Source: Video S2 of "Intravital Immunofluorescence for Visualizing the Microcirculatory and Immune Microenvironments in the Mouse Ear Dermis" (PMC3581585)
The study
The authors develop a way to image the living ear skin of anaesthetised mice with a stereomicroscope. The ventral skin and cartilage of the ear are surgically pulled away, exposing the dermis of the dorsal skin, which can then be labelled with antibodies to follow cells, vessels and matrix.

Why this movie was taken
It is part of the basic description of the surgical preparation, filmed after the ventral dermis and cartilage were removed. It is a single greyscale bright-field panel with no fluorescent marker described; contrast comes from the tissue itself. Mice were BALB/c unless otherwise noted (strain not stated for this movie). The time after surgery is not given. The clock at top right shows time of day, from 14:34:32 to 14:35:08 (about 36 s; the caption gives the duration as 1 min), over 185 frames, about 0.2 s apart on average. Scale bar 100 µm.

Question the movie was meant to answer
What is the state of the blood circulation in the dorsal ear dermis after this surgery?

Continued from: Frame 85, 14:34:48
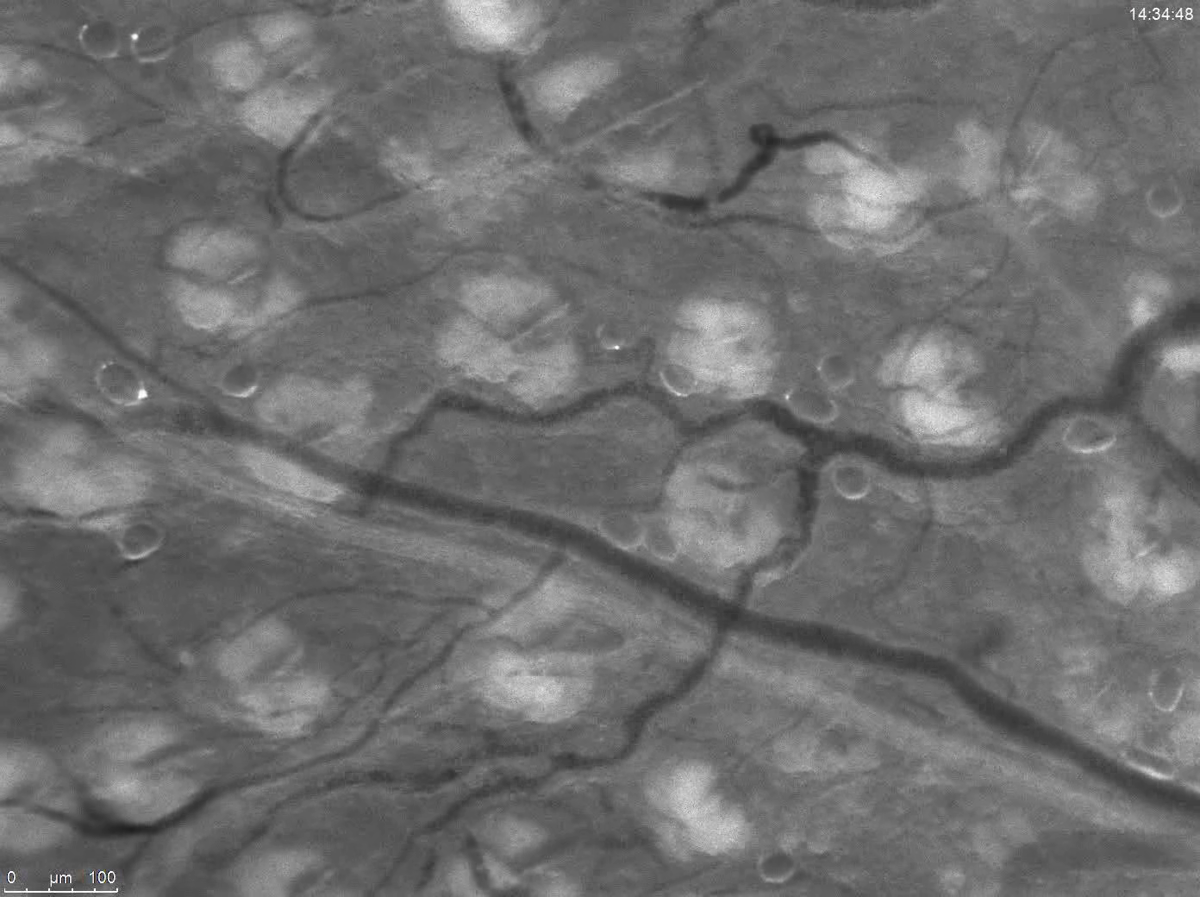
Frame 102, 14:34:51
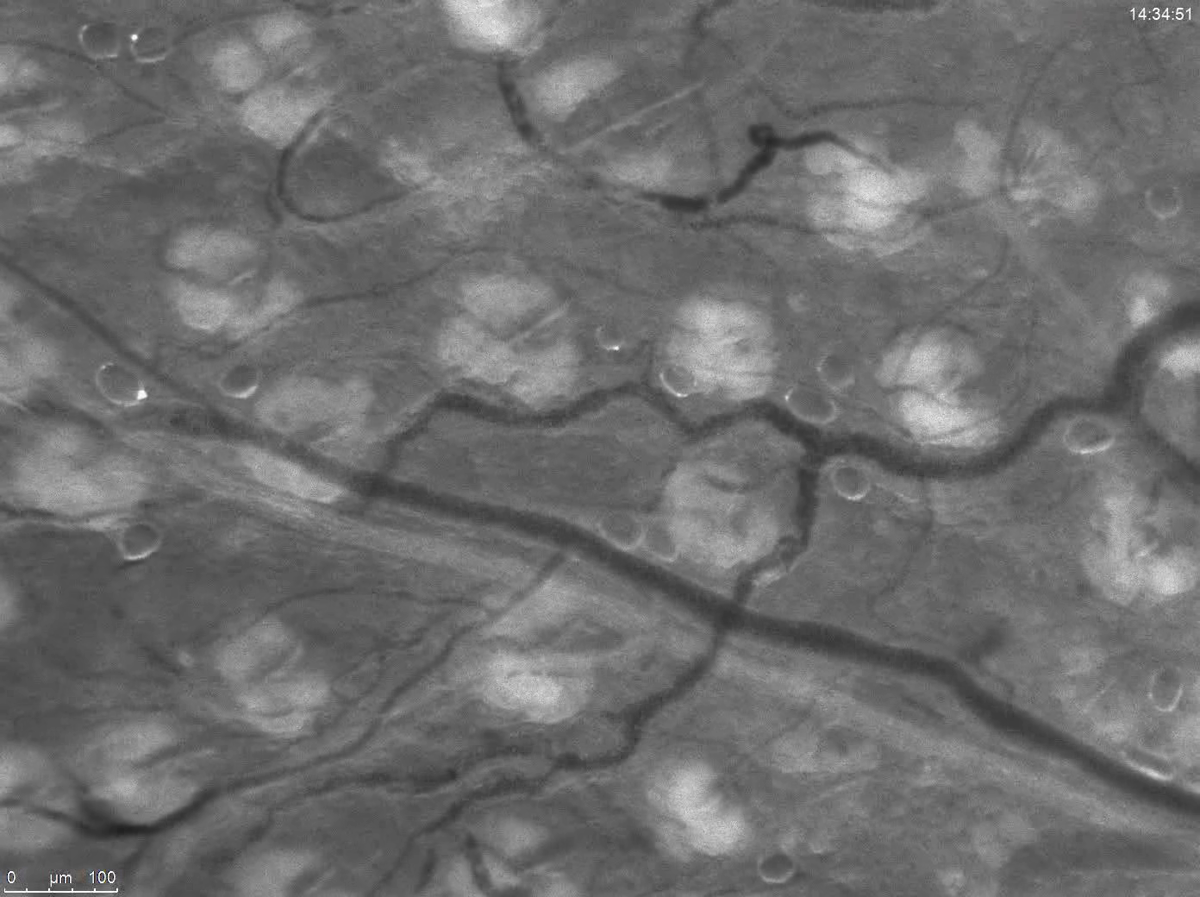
Red cells are creeping, not simply flickering, through the slowest vessels. In the fine channel that runs from the dark loop to the foot of the beaded, very dark upper segment, a red-cell group moves toward that segment at only about 5-7 µm/s, while material on the other side of the same foot also moves toward it. Two streams meeting there need an outlet, probably a vessel leaving the plane of focus. The very dark segments themselves do not change inside, so moving and stationary blood lie next to each other.

The far part of the cross-link beyond the straight trunk is now at its palest, having lost nearly all its red cells. In the capillary under the neighbouring follicle unit, groups and gaps still advance. The thin arc above that unit is only marginally fainter.

The trunks, the branch beside the follicle unit and its crossing or junction with the straight vessel keep their width and filling about 19 s in, which argues against progressive spasm or leak on this timescale.

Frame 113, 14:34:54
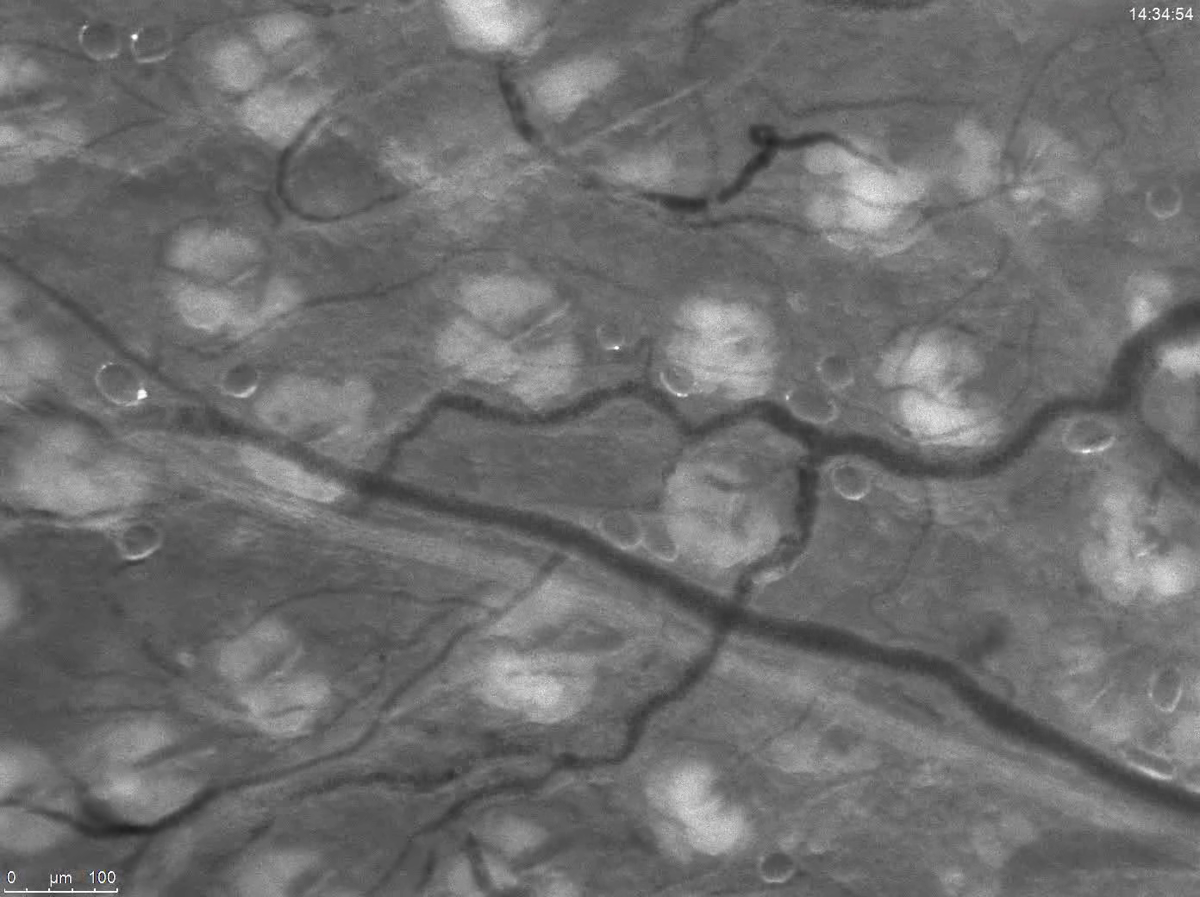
The circulation is split between moving and stationary blood. The very dark upper vessel holds its lower block, the pale break, the climbing segment and the knot exactly as before, and the break is no clearer than at the start, so its contents are not passing through. Beside it, the capillary crossing the follicle unit next to the knot keeps its rapidly changing red-cell column. A local blockage, cut outlet or clot would stop one vessel while its neighbours flow; the movie does not show which.

In the capillary curving under the follicle unit below the straight trunk, a long pale plasma gap followed by a dense red-cell group moves on at about 7 µm/s. The cross-link beyond the straight trunk remains nearly empty of red cells.

Both trunks and the branch meeting or crossing the straight one hold their width, with no visible spasm or leak by 22 s. The thin arc above the follicle unit can still be traced.

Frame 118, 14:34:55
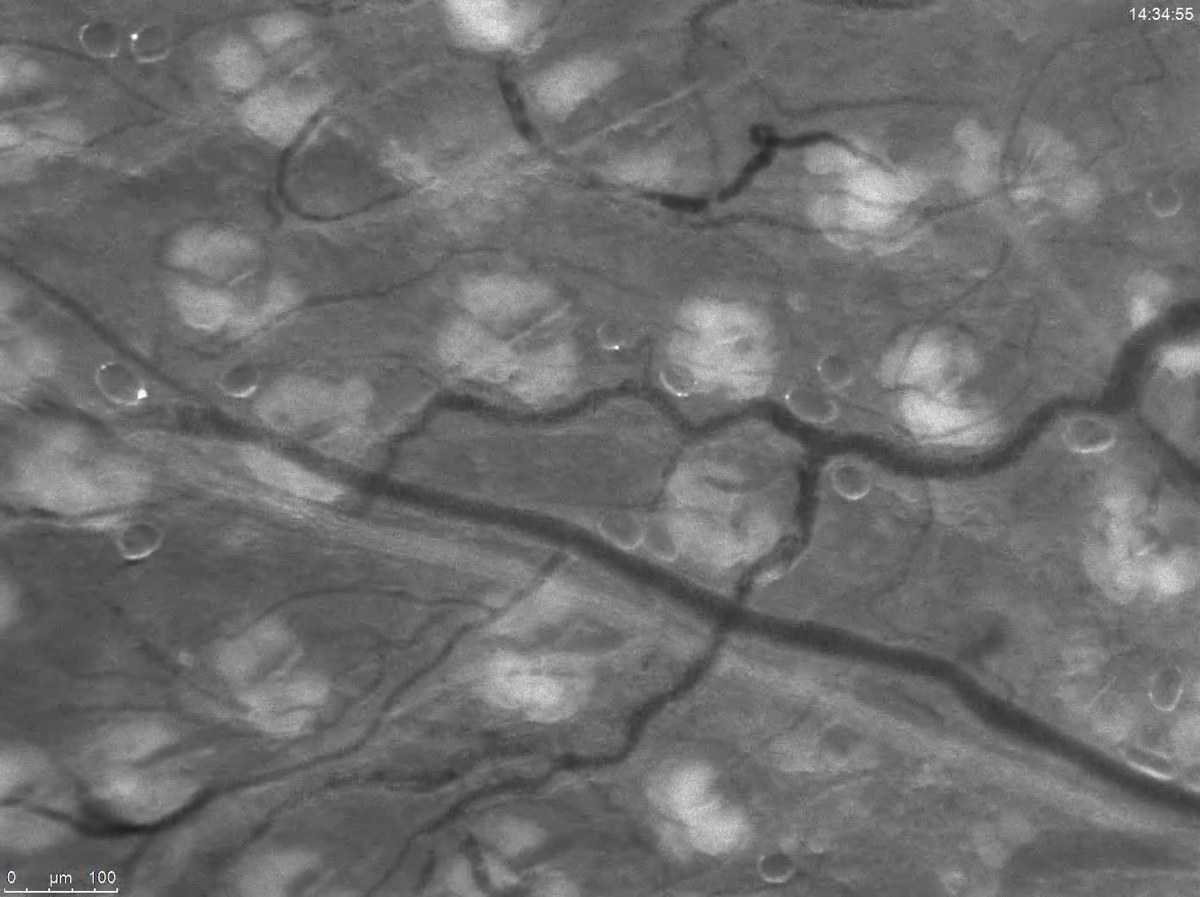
Blood keeps moving through the fine dermal vessels without any visible change in vascular tone. Over this second, the pale plasma gap in the capillary under the follicle unit below the straight trunk advances by only several micrometres, and the cross-link beyond the straight trunk stays pale, so its supply of red cells is still low. The slender arc descending from the wavy trunk and a fine vessel near the very dark upper segments are slightly darker at the end, while the thin link beside the looped follicle unit is unchanged. Small shifts in red-cell content could explain this, and since the vessels do not all change together it need not be a field-wide change in clarity or capillary recruitment.

Both trunks and the branch meeting or crossing the straight one keep their width and darkness, with no spasm or leak. The very dark upper segments keep their bends, blocks and breaks, so the packed red cells there remain stationary on this scale.

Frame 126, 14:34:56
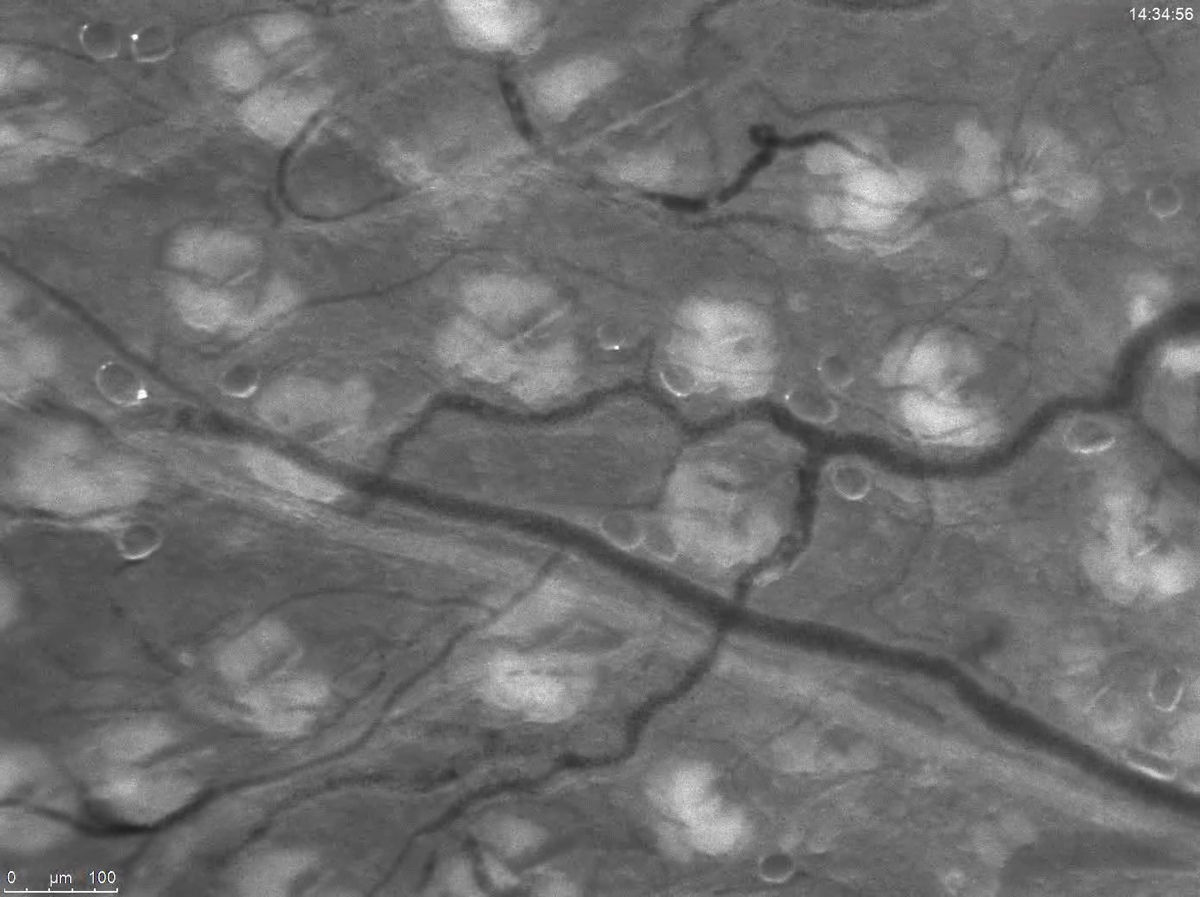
The fine vessels keep their slow traffic while the larger ones hold steady. In the channel leading from the dark loop to the foot of the beaded, very dark upper segment, the trailing red-cell group is still creeping toward that foot at about 6 µm/s. The capillary under the follicle unit below the straight trunk carries its plasma gap and the dense group behind it a little farther. The slender arc descending from the wavy trunk and the thin vessel near the very dark upper segments return to their usual darkness, so their gain in the last note was brief, too short to count as recruitment.

The straight trunk, the wavy trunk and the branch meeting or crossing the straight one keep their width and filling, so there is no visible spasm or leak about 24 s in. The very dark upper segments keep their knot and pale breaks. Plasma gaps elsewhere move visibly within a second or two and these do not, which favours stationary packed red cells.

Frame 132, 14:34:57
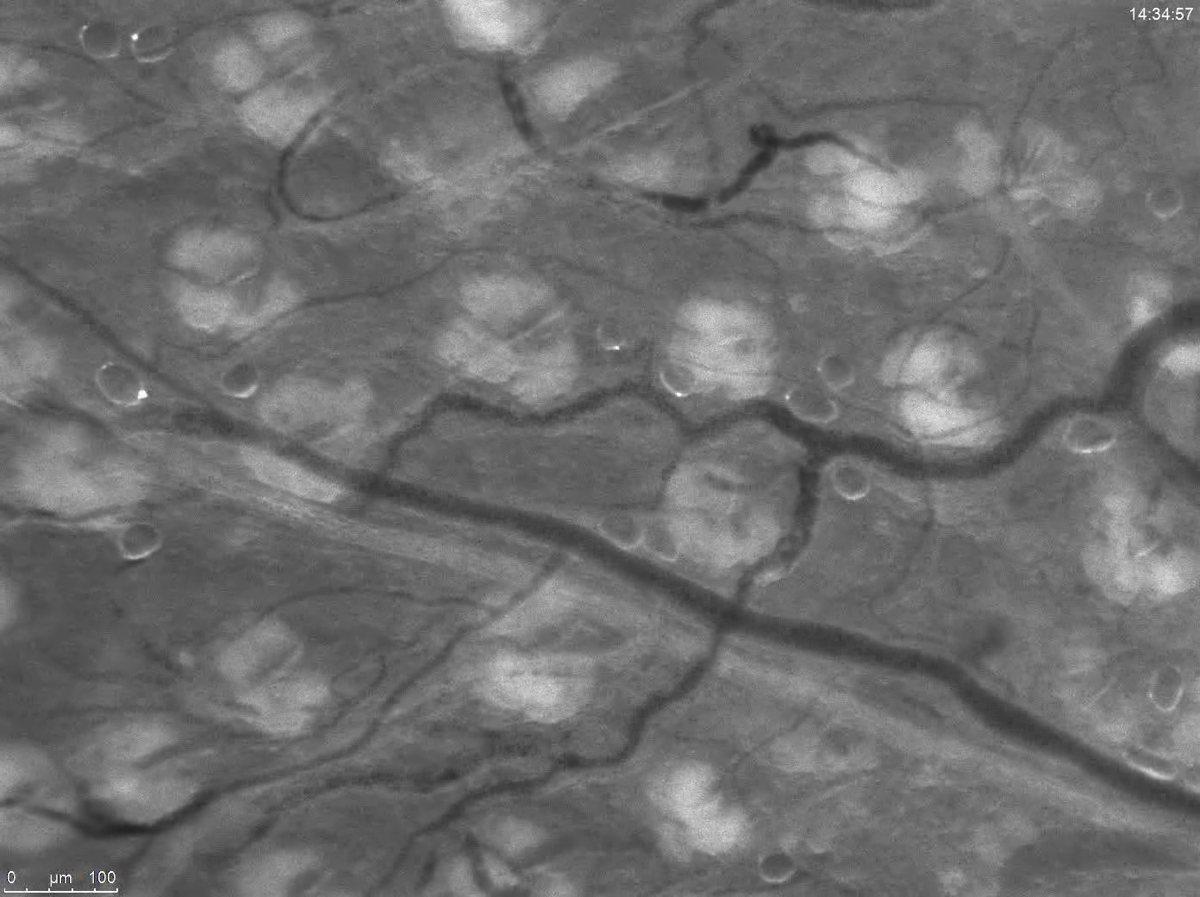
The dermal circulation keeps its uneven distribution of red cells over this second, with no visible spasm or leak by about 25 s. The upper limb of the small loop beyond the straight trunk remains pale and red-cell-poor, although the branch supplying it is dark and its contents keep flickering. Plasma can thus pass through, or stand in, a side path while most cells take the wider route; without a plasma label these cannot be separated. In the capillary under the neighbouring follicle unit, the dense red-cell group behind the plasma gap moves on at about 7 µm/s.

Both trunks and the loop above the straight one keep their width and darkness. In the very dark upper vessel, the pale break between the lower block and the climbing segment is in the same place and as distinct as before. It may be plasma caught between packed cells or a vessel passing out of focus; either way it is not a gap carried by flow.

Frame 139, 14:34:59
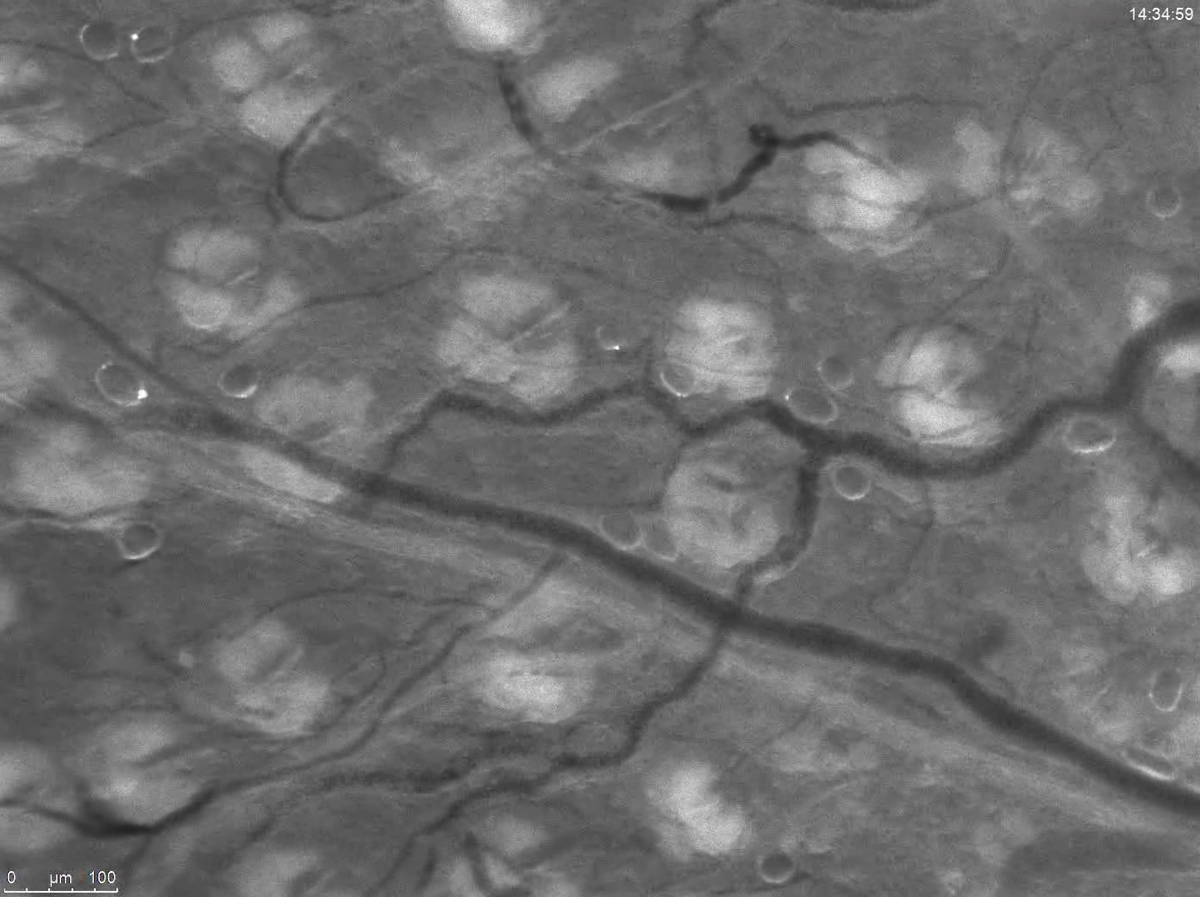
Red cells begin to refill the upper limb of the small loop beyond the straight trunk. After several pale seconds its column darkens, starting at the end farther from the branch, so the cells are entering from the opposite side to earlier. In such a side link, flow follows the small pressure difference between its two ends, and a slight change in either parent can reverse it; that is the probable cause here, since no vessel visibly changes width. The branch beside the follicle unit looks lumpy and then more even just before the straight trunk. Its contents flicker well above the surrounding tissue, so uneven groups of red cells streaming past are the likely reason, though direction is unreadable.

Both trunks and the loop above the straight one hold their width and darkness, with no visible spasm or leak by about 27 s. The very dark upper vessel keeps its knot, lower block and pale break unchanged.

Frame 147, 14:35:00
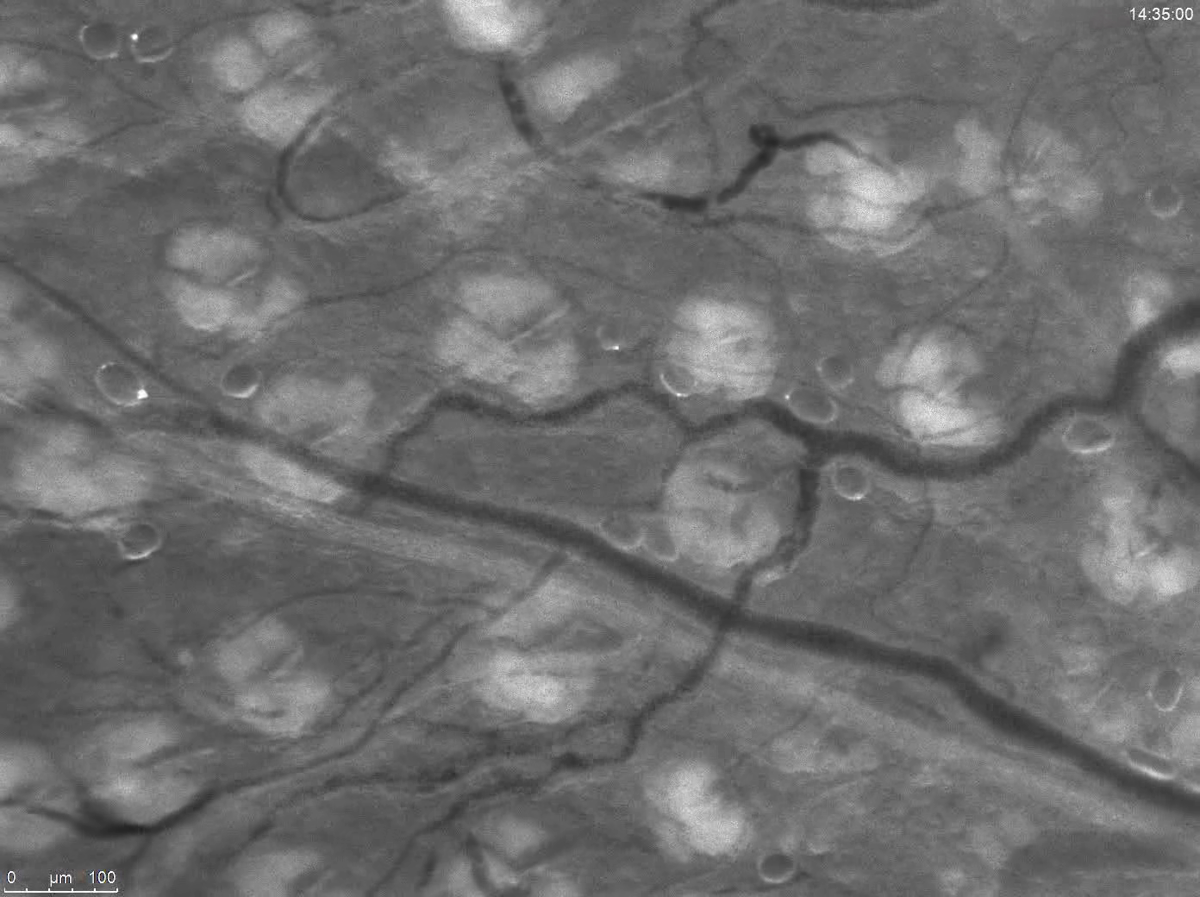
The reversed filling of the loop limb beyond the straight trunk continues. The dark red-cell column extends from the far end back toward the branch at roughly 10-15 µm/s, and most of the limb is visibly darker by the end. Earlier cells in this limb moved away from the branch, so the pressure difference across this side link has probably changed sign. The branch and its neighbours keep their calibre, so the change need not have come from spasm in view. In the vessel skirting the follicle unit at the narrow end of the straight trunk, another pale plasma stretch appears at the outer end.

Both trunks and their side loops hold their width, with no visible spasm or leak by about 28 s. The branch beside the follicle unit keeps its lumpy, changing contents. In the very dark upper vessels, the pale break below the climbing segment and the separate dark blocks nearer the upper edge are unchanged, as expected of red cells that are not moving.

